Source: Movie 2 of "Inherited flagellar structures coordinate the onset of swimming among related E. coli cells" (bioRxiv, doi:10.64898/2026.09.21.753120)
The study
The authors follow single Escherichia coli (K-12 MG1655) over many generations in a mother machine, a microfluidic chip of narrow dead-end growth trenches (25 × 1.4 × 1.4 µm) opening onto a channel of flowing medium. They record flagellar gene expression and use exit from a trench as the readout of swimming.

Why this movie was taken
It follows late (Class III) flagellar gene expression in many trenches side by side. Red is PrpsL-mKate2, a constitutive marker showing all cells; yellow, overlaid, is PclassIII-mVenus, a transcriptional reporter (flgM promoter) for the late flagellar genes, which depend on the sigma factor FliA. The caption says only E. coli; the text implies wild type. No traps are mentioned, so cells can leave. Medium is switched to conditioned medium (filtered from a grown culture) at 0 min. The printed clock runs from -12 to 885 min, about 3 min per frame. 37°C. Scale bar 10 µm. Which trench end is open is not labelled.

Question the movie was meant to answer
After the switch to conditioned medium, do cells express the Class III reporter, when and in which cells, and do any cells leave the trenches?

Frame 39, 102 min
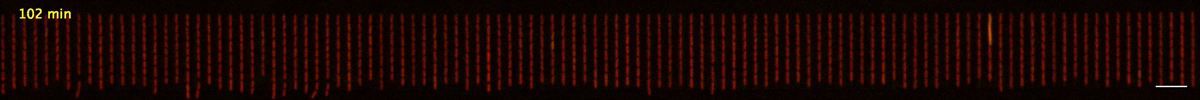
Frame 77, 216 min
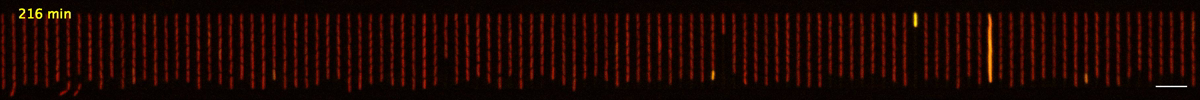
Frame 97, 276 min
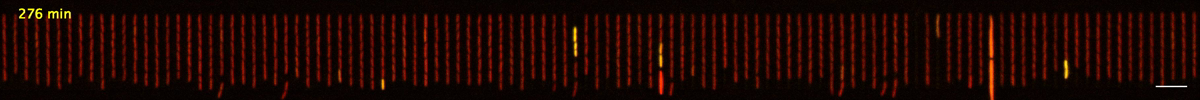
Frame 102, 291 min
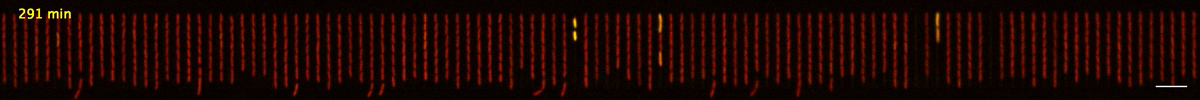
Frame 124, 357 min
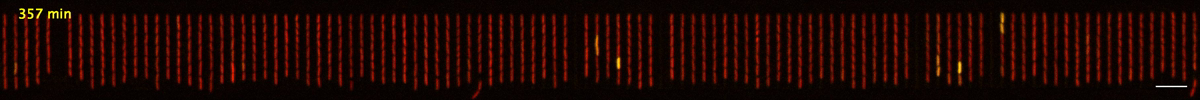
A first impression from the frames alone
The early Class III-positive filament elongates at a near-constant speed instead of exponentially. Rough lengths read against the scale bar are about 10 µm at 102 min, 14-15 at 141, 17-18 at 165, 20 at 192, 22 at 216 and 25 at 243. That is about 0.11 µm/min throughout. Its apparent doubling time therefore stretches from about 65 min to well over 100 min, while normal siblings double in about 35-50 min. mKate2 per length also becomes clearly higher than in neighbours, and mVenus falls relative to it. Cells whose DNA content is limiting are known to drift from exponential to linear growth. A replication or segregation block that also changes the proteome is therefore a plausible guess, and could explain why this cell activated earlier and more strongly than any other.

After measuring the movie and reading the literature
An undivided bacterium shifts to straight-line growth
One bacterium that stopped dividing first grew exponentially like its neighbours, then from about 9-10 µm long lengthened by a nearly fixed amount per minute; this resembles published cells whose DNA has become limiting, but DNA was not imaged here.

The decisive test for the proposed cause, chromosome content, cannot be run on these movies. What can be settled is how the cell grew.

The closed-end cell that first turns on the late flagellar reporter becomes a filament, and its growth changes on the way. I tracked its lower septum and then its lower edge in nearly every frame. From 3.6 to about 9 µm it doubles every 42 min, like its neighbours (medians 39-44 min). It then adds about 0.12 µm per minute for 75 min and roughly 0.1 until it runs off the picture at 27 µm. Over 93-264 min a line beats an exponential by more than 100 AICc units. It is not perfectly linear: growth dips at 174-183 min, and the last segment alone fits a slow exponential, doubling in 159 min, better than a line. The adjacent cell keeps doubling in about 41 min. One midcell septum appears only at about 255 min, so this is one cell and not a chain shedding daughters.

The observation stands, with corrections. Growth was normal before the break. Red rises late, up to about 1.65-fold after 210 min, through a partly clipped overlay. The cell was first to activate but not brightest: 11 other trenches match or exceed its peak.

Two further filaments were fitted, so drift is seen in 2 of 3. A wild-type filament in Movie 3 slows in the same way, doubling times stretching from 43 to 236 min, then nearly stops near 21 µm. A ΔflgM filament in Movie 9 stays near-exponential to 29 µm. Strain and growth class are confounded in so small a sample, and other visible filaments were not fitted.

Replication-blocked one-chromosome filaments drift towards linear growth while division-blocked, multi-chromosome ones do not (PMC11666246). DNA limitation is thus the leading candidate, at about 40%. The late midcell septum argues against a permanent single chromosome, and Movie 3's near-arrest fits general damage equally well. Flagellar burden is not excluded: Class III rises just as growth slows, and another elongating positive cell doubled in about 60 min, slower than normal. A bright cell doubling in 44-47 min argues the other way, but its reporter was already fading.

The source text removes cells of 13 µm or longer from its mother-cell analysis, and the five figures opened (1, 4, S2, S6, S9) show no filament growth; nine figures were not opened. This is a real, well-measured case of a known kind of behaviour, with its cause untested. A nucleoid label would decide it.

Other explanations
1. General damage or another lesion that lowers growth capacity (0.25). FOR: rare spontaneous filaments; Movie 3 near-arrest; a wide, bright-red cell beside Class III cells in Movie 2. AGAINST: normal growth until about 93 min.
2. Cost of strong flagellar expression (0.20). FOR: Class III rises at 93-99 min, just as the rate starts to fall (1 filament); one elongating Class III-positive cell (x≈596) has Td of about 60 min, slower than the 47 min norm (lengths; linear vs exponential not fitted). AGAINST: one bright cell (x≈489) has Td 47 then 44 min (lengths), but its mVenus was fading, so it does not test active production; the Movie 3 filament slows while mostly red; the Movie 9 filament is reporter-bright by frame 150, but reporter was not measured during its growth; in Movie 2 slow growth outlasts mVenus production.
3. Friction, diffusion or confinement (0.10). AGAINST: columns of the same length double in about 40 min and the Movie 9 filament reaches 29 µm. A single stiff or wide filament may still differ; width was not reliably measurable.
4. Measurement artefact or chain of cells (0.05). AGAINST: red and green edges agree, 3-min sampling, no septum until about 255 min.
mKate2: slower dilution of a stable protein could explain the rise (inference). It does not diagnose linear growth, since it also rises in the near-exponential Movie 9 filament, from 0.6x to 2.2x neighbours over the tracked span and 2.8x by frame 148.

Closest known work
Nearest paper opened: PMC11666246 (eLife 2024; passages read). Replication-blocked (CRISPRi-oriC, dnaC2) 1N E. coli filaments converge towards linear growth; FtsZ-depleted multi-N filaments stay near-exponential; genome dilution changes the proteome; the slowdown does not need recA or ppGpp. SAME: exponential-to-linear drift in some filaments and not others. DIFFERENT: spontaneous filaments, conditioned medium, mother machine, DNA content unknown, flagellar reporter present. LEFT AS NEW: only that spontaneous filaments in this setting show such drift (2 of 3 fitted), one with Class III onset at the break.
Not opened, abstracts from search only: PMC11996336 (model of non-exponential growth); PMC10963238 (Δmin cells more motile); PMC10530849 (flhDC overexpression inhibits growth).

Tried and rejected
Internal landmarks, to ask whether elongation is uniform along the filament: inconclusive. Cell width: noisy and affected by saturation. Unmixed mKate2 ratios of 0.57-0.6 at 129-153 min are clipping artefacts. An automatic search for other long cells in Movie 2 mostly returned missed septa (checked). Other Movie 3 filaments drifted out of the crop, were already long or carried septa, and were not fitted, so 2 of 3 is a count of fitted filaments, not a survey. Movie 3 and 9 tracks were guided by hand-set anchor positions; one early Movie 9 window gives Td 37 min, faster than the rest.

